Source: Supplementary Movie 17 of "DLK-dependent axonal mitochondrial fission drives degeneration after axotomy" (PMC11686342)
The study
The authors cut single axons of human iPSC-derived glutamatergic neurons (i3Neurons) with a laser, film the axon on the cell-body side of the cut, and test what the stress kinase DLK does in the response of axonal mitochondria.

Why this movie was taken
It is one of a set in which DLK knockout neurons are given back either normal DLK or a mutant form. Here it is DLK-S302A-GFP, which cannot be trans-phosphorylated and is catalytically inactive. Green is the DLK-S302A-GFP; red is, from the paper's constructs, most likely mitochondria (mito-RFP). The colours are not labelled in the frames. Single panel, one axon. By the methods, five images are taken before the cut, then imaging continues for about 5 min, one image every 5 s. The printed clock runs from 00:00 to 05:20 (marked 'sec', but it reads as min:sec). Scale bar 25 µm. The cut site is not marked.

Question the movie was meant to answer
In an axon whose only DLK is the inactive form, do the number, length and shape of the mitochondria change after the cut, and if so when and where?

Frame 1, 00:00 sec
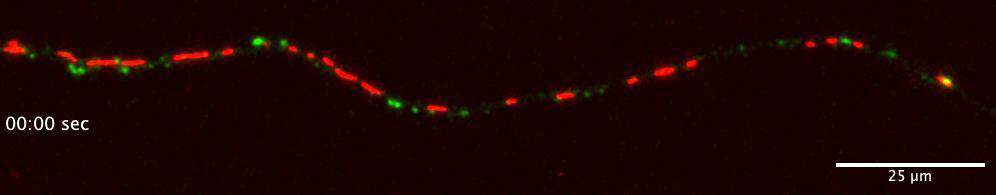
This is a stretch of a human neuron's axon, about 165 µm long, whose supply lines are about to be cut. In axons generally, mitochondria supply ATP and buffer calcium. Motors carry some of them along microtubules while others stay docked, and fission and fusion set their length. DLK is a kinase that senses axon damage. It is known to be palmitoylated, which anchors it to vesicles, and to switch on when its molecules phosphorylate each other at S302 [PMC10886912]. The S302A form cannot do this, so in this knockout background the axon has DLK protein but should lack its kinase signalling. The test is whether mitochondria still remodel after the cut.

By the methods, the axon should still be intact here, and it looks continuous and unswollen. About twenty mitochondria, assuming that is what the second marker labels, lie in single file as separate rods, from dots of 1–2 µm to rods of about 6 µm. The longer ones crowd one half of the stretch, while the other half has shorter ones and long gaps. DLK-S302A-GFP forms puncta, probably vesicles, mostly beside or between mitochondria; only one bright spot clearly overlaps. A single frame cannot show which mitochondria are moving, nor which end faces the cell body.

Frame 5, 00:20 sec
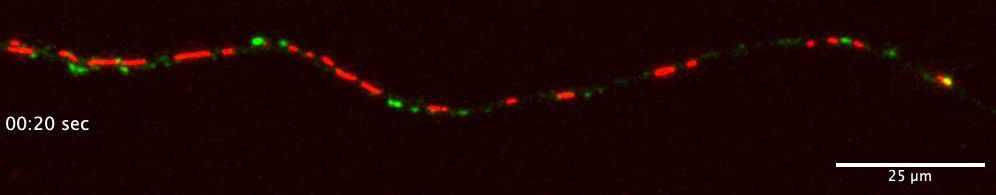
The axon appears still to be in its pre-cut baseline: by the methods these five images precede the laser, and it stays continuous and unswollen. Nearly all its mitochondria hold position and length, so they are probably docked, and the bright DLK-S302A-GFP puncta also barely move.

Two mitochondria are exceptions. A rod at one end of the stretch creeps about 1.3 µm inward over 20 s. A small one, nearer the middle, travels about 3 µm within 5 s, roughly 0.6 µm/s and typical of motor-driven transport, until it abuts a larger stationary mitochondrion. It stays there at 10 s, but a gap separates the two at 15 s, so the contact was probably not complete fusion. By 20 s it is no longer seen as a separate body. Its neighbour is no longer than at the start, and the mitochondrial signal there falls by about 14% in that single step. Departure is therefore likelier than fusion, though no new body appears nearby and it may have slipped out of focus.

The apparent loss of one mitochondrion is therefore pre-injury traffic, against which changes after the cut must be judged.

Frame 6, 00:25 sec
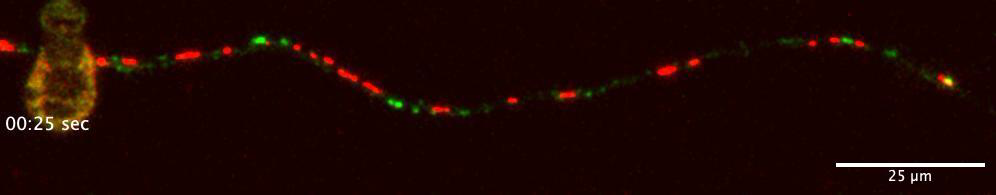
The laser has now cut the axon, and the mitochondria beside the wound shorten within 5 s. About 12 µm of axon is replaced by damaged material that glows in both channels, so this is probably broad-spectrum debris or a burn mark, not DLK or mitochondria gathering there. The mitochondria and bright DLK-S302A-GFP patch that lay here are destroyed or hidden. The long remaining stretch is probably the cell-body side, since that is the side the authors film.

On that stretch, the response is strongest nearest the cut. A 5 µm rod that reached into the burn is now only a round body of about 2 µm at its edge, the rest probably destroyed or hidden. The next rod, about 6 µm farther on, goes from 4.4 to 2.7 µm, and a 6 µm rod about 16 µm away is now 4.4 µm. These two leave no daughter fragments, so this looks more like contraction or rounding than fission. Calcium rushing in through the open end is a likely cause, known from other injured axons, though direct laser damage could contribute. Farther away, mitochondria and DLK puncta are largely unchanged. If the shortening persists, its start within 5 s suggests that this first local response does not need active DLK.

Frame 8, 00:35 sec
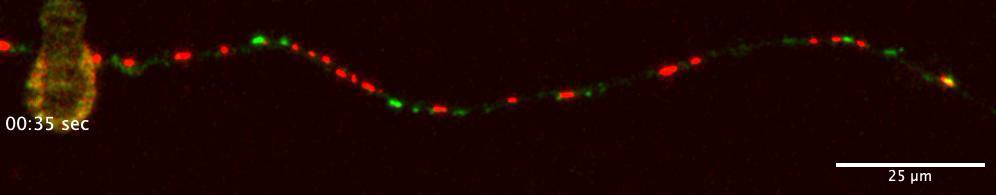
A mitochondrion about 43–45 µm from the wound divides while those nearer the cut keep contracting. It was a continuous rod of about 4 µm in every image up to 00:25. At 00:30 a gap separates pieces of about 2.3 and 1.5 µm, which together equal its former length, and the gap holds at 00:35. This is probable fission, although two mitochondria pressed end to end beforehand cannot be wholly excluded. It happens in an axon whose only DLK is the inactive form.

Near the wound, the rod that had already shrunk to 4.4 µm falls to about 3 µm, most of it in the first 5 s, and its neighbour closer to the cut becomes nearly round. Neither leaves fragments, which favours contraction there, and the steady progression makes momentary defocus less likely. The rod just beyond the dividing one shortens from 3.5 to 2.7 µm, whereas mitochondria beyond about 75 µm hardly change. That gradient fits a signal entering at the wound, probably calcium.

DLK-S302A-GFP forms a bowed band beside the near-wound mitochondrion, perhaps reflecting local axon distortion, but its bright puncta stay put and do not gather at the dividing or shortening mitochondria. Early remodelling thus proceeds without active DLK.

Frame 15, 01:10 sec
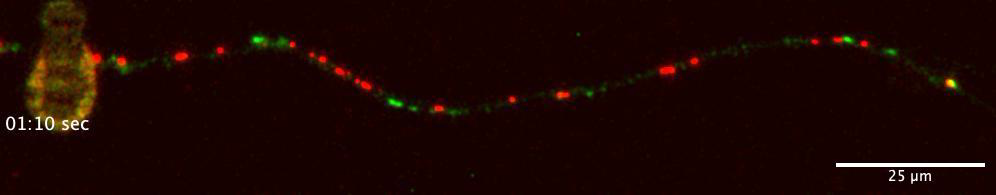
The fragment that split off at 00:30 now divides again. Its gap from the parent deepens by 00:40–00:45, then the 1.5–1.8 µm piece shows two peaks at 00:50 and two separate dots by 01:00. The dots part in opposite directions: one moves back against the parent, the other drifts toward the next rod, away from the wound. This makes true fission likelier than the separation of two abutting mitochondria, and again no active DLK is present.

Elsewhere the response is contraction, and it now reaches well beyond the wound region. About 60 µm from the cut, one rod shortens from roughly 2.5 to 1.8 µm. Rods about 80 and 95 µm away look somewhat shorter, and the DLK-overlapping mitochondrion near the far end becomes rounder. These leave no obvious fragments, and the distant changes are small enough that bleaching could contribute.

The severed axon is also relaxing mechanically. Across the wound, a mitochondrion and a DLK-S302A-GFP punctum slide away together by about 1 µm over 35 s, which suggests stump retraction, not motor transport. On the filmed side, the near-wound mitochondrion drifts about 1 µm toward the cut while the bowed DLK band beside it straightens. Other DLK puncta stay put, with no recruitment to mitochondria.

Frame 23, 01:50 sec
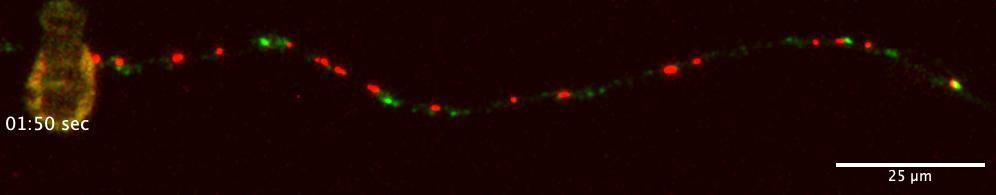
The fragments of the divided mitochondrion now join neighbours, so its fission leaves no lasting extra bodies. At 01:10 one dot lies against the parent rod and the other beside the next rod away from the wound. The second is no longer separate by 01:20 and the first by 01:35, and both resulting bodies stay single to 01:50. This could be fusion, which would pass part of one mitochondrion to another, or bodies too close to resolve. A third pair, about 37–39 µm from the wound, also closes by 01:25–01:35 but shows two bodies again at 01:40, so that contact was probably docking or overlap, or a brief "kiss-and-run".

From about 01:30, the rod that received the far dot moves about 1.3 µm away from the wound while the bright DLK-S302A-GFP punctum beside it moves about 1 µm toward it. Such opposed motion is not uniform retraction, though it is slow for motor transport. Their approach, without clear overlap, does not show recruitment. Elsewhere mitochondria mostly keep their short, rounded shapes, so the contraction has not recovered.

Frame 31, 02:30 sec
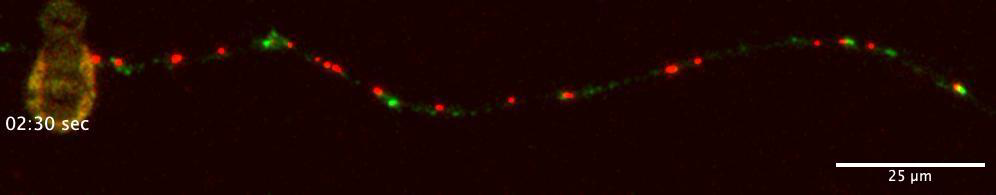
Forty seconds on, mitochondria about 40 µm from the wound are exchanging neighbours rather than fragmenting. The small and medium bodies that were touching at 01:50 draw apart, leaving a clear gap by 02:10. The medium one shifts about 0.6 µm away from the cut, then its gap to the next short rod closes abruptly between 02:25 and 02:30 as that rod moves toward it. This supports the docking or "kiss-and-run" reading for the first pair, but a single frame cannot show fusion of the second. The rod, formed from an earlier pair, remains one body.

Farther along, a mitochondrion and its adjacent DLK-S302A-GFP punctum shift together about 1 µm away from the wound, more like local axon movement than independent transport. The DLK-rich patch beside this cluster develops a peak off the axon's line, perhaps a swelling or protrusion. DLK does not visibly gather on mitochondria, and they show no clear recovery of length.

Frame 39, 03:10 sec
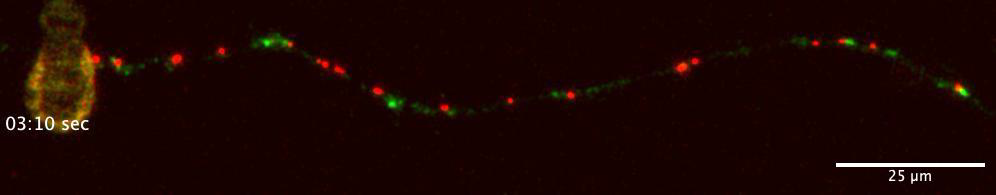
Two mitochondria about 95 µm from the wound close up on each other. Both barely move until 02:55. By 03:05 the larger has advanced about 1.4 µm away from the cut, and its smaller partner then edges toward it, so their centres go from about 4.5 to 2.4 µm apart. A start after a pause, with its partner almost still, suggests a brief motor pull or local tether release rather than whole-axon drift. They touch but stay distinct, so fusion is not shown.

Contraction also continues at distance: the rod about 80 µm away rounds from roughly 2 to 1.4 µm and stays round without fragments, supporting the earlier tentative call.

At 40 µm, the medium mitochondrion lies closer to its smaller neighbour again, with a gap to the rod it had met, which argues against lasting fusion there. The off-axis DLK-S302A-GFP peak sinks by 02:35, rises again by 02:45 and is low at 03:10. It is a fluctuating feature of a persistent DLK-rich patch, perhaps vesicles moving in a small side protrusion, though the axon outline is unlabelled. DLK shows no clear recruitment to mitochondria.

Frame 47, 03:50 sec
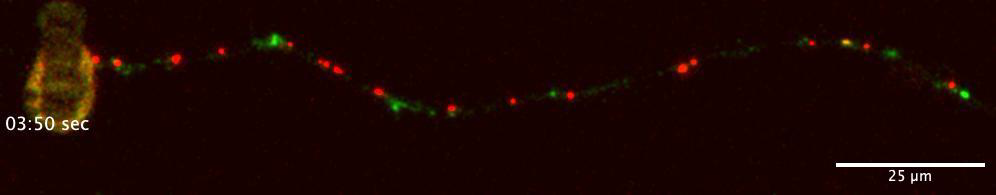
The axon's far half now loosens one mitochondrion–DLK pairing and closes another. About 150 µm from the cut, the mitochondrion that overlapped a DLK-S302A-GFP punctum moves roughly 1.3 µm toward the wound, mostly between 03:15 and 03:25 and again at the end. The punctum barely moves, leaving the two about 2.5 µm apart, so any attachment was weak, or they merely lay side by side. About 130 µm away, a punctum and its adjacent mitochondrion come to overlap by 03:45 while mitochondria on both sides shift up to 1 µm woundward. This looks more like local rearrangement than DLK recruitment.

About 60 µm from the cut, a mitochondrion creeps about 1.1 µm away from the wound at roughly 0.03 µm/s, too slow and steady for typical motor runs. The next one shifts less and the one beyond stays still, so local axon relaxation or slow drag is likelier than uniform retraction.

The touching pair at 95 µm remains distinct. Mitochondria stay short and round, with no clear fragmentation or length recovery.

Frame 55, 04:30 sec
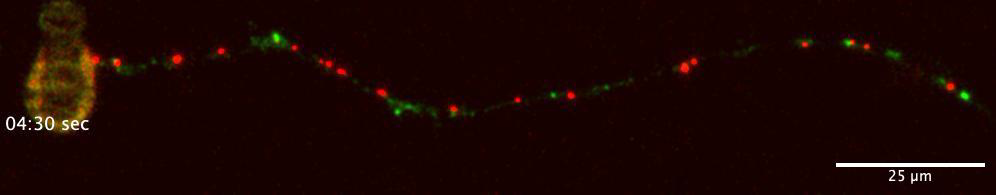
Neighbouring stretches of the axon now shift their mitochondria in opposite directions. About 33–50 µm from the cut, several mitochondria stay nearly still until 04:25, then step together about 0.5–0.6 µm away from the wound in 5 s, and those at 60–70 µm shift slightly with them. Mitochondria nearer the wound and at 80 µm hold still, as does the bright DLK-S302A-GFP punctum beside the moving group. Simultaneous movement of separate organelles suggests a shared mechanical cause, perhaps a release of local tension or a slip of the microtubules they are docked on, not individual motor runs.

About 120 µm away, a mitochondrion instead creeps 1.2 µm toward the wound over 40 s. Just beyond it, the mitochondrion that had come to overlap a DLK punctum passes it: having lain on the punctum's wound side, by 04:05 it emerges on the far side, and the two remain in contact. Passing through the overlap without being held there argues against firm attachment of inactive DLK, although close contact continues.

Mitochondria remain short and round, with no clear new fission, lasting fusion or length recovery, so the early contraction persists about four minutes after injury.

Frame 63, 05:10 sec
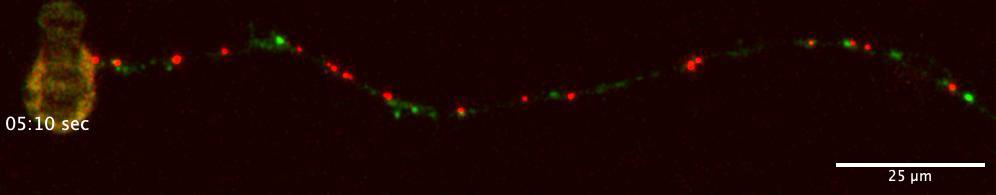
The axon's interior now creeps as a unit away from the wound, probably toward the cell body, continuing the slide that began with the 04:25 step. Mitochondria about 40–70 µm from the cut move about 1.2 µm together over 40 s, about 0.03 µm/s, too slow and too coordinated for separate motor runs. Displacement falls to zero toward the cut, so the near-wound stretch seems anchored while the part beyond is pulled, probably by cytoskeletal tension.

The pull is not uniform. At 80 µm a mitochondrion and nearby DLK-S302A-GFP punctum end where they began while mitochondria on both sides move, as if tethered. Beside the moving group, an off-axis DLK punctum stays put while one within the axon travels along, so the former probably sits in a side protrusion or adhesion. At 120 µm the mitochondrion reverses its earlier woundward creep.

About 60 µm from the cut, a DLK patch stays within about 1 µm of a mitochondrion and moves with it, with increasing overlap. The shared drift could carry both, so this is persistent closeness, not proof of recruitment. Mitochondria stay short and round; the pair at 95 µm presses closer without clear fusion, and no new fission or length recovery appears. Whether active DLK would change this needs the normal-DLK rescue.

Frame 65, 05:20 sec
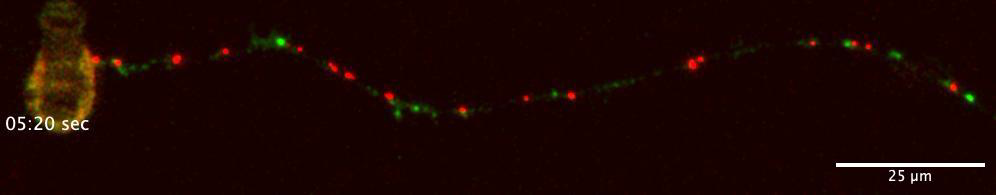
The axon's interior is still creeping away from the wound as the movie ends. Mitochondria about 50–70 µm from the cut and the pair near 95 µm move roughly 0.2–0.3 µm in 10 s, close to the earlier 0.03 µm/s. The near-wound mitochondria and the one at 80 µm stay fixed, supporting uneven anchoring under a shared pull.

About 40 µm from the cut, the smallest mitochondrion closes onto its medium neighbour and is not resolved separately in the last image. Earlier contacts here came apart, so this may be another temporary one, and fusion cannot be judged.

Overall, this axon's mitochondria shortened and rounded within seconds near the wound, later at a distance, and did not recover in five minutes. One rod about 45 µm away probably divided at 00:30 and its fragment again by 01:00, but the pieces joined neighbours by 01:35. About eighteen bodies on the filmed side before the cut became nineteen or twenty, then about seventeen resolved ones, so fission was limited and left no lasting rise in number. A few DLK-S302A-GFP puncta stay beside mitochondria, without general gathering. Rounding and this limited fission evidently did not need active DLK; whether active DLK adds more requires matched normal-DLK axons.

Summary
In axons, mitochondria supply ATP and buffer calcium, and fission and fusion set their length. DLK is a damage-sensing kinase, here present only in its inactive form. Before the cut (00:00–00:20) about twenty mitochondria, dots to rods of about 6 µm, lay mostly still. One moved at about 0.6 µm/s, then was lost from view.

By 00:25 the axon was cut, and mitochondria within about 20 µm were already shortening. By 00:35 a 6 µm rod was about 3 µm long, without visible fragments. At 00:30 a continuous 4 µm rod about 45 µm away split, and by 01:00 its smaller piece had split again; the pieces joined the parent and a neighbour by 01:35. By 01:10–02:45 mitochondria 60–80 µm away had rounded too. Calcium entering at the wound, possibly with energy failure, is a likely but unmeasured cause.

From 01:10 other mitochondria repeatedly touched and parted, without proven fusion. From 04:25 to 05:20 the axon interior crept unevenly away from the wound at about 0.03 µm/s. The mitochondria stayed short and round. DLK-S302A-GFP did not gather on them generally, though a few puncta stayed alongside.

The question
Shape and length change; number rises only briefly. Shortening and rounding start near the cut by 00:25, are clear by 00:35, extend to about 60–95 µm by 01:10–02:45, and persist at 05:20. On the filmed side about eighteen bodies become nineteen or twenty at 00:30–01:00, through two probable fissions of one rod, and about seventeen resolved ones at the end. Compare 00:20, 00:30, 01:00, 01:35 and 05:20.

The answer is clear for this axon, assuming the second marker labels mitochondria; bleaching may add to the slow distant shortening, but not to the changes within seconds. In this set's wild-type axon (Movie 11) long mitochondria break into chains of beads, whereas in the knockout axon (Movie 12) most only shorten. This axon looks nearer the knockout: rounding and some fission can occur without active DLK, but how much active DLK adds needs matched normal-DLK axons and replicates.

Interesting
1. Mitochondria shorten first near the wound and later farther away, while only one rod clearly divides. A travelling calcium or depolarisation signal could cause both. The order is fairly sure, the cause a guess. In other cut axons, fission needs Drp1 and mitochondrial calcium uptake [PMC8209475]. Film calcium and membrane-potential sensors together, cut in calcium-free medium, and inhibit Drp1 to separate contraction from fission.

2. Organelles move unequally: the near-wound stretch and the mitochondrion about 80 µm away show almost no net movement from 04:30 while groups on either side creep away from the cut. Cytoskeletal tension acting between adhesions could explain it. The movement is clear, the mechanism moderately likely. Track microtubule fiducials and adhesion markers, with or without myosin II inhibition.

3. DLK-S302A-GFP appears in off-axis patches about 30 and 50–55 µm from the cut, visible from 02:30 and 03:50 respectively, fluctuating in shape and still present at 05:20. These may be small protrusions or adhesions holding DLK vesicles. Confidence is low, since the axon outline is unlabelled. Add membrane and actin markers, and compare normal DLK, a palmitoylation mutant and GFP alone.

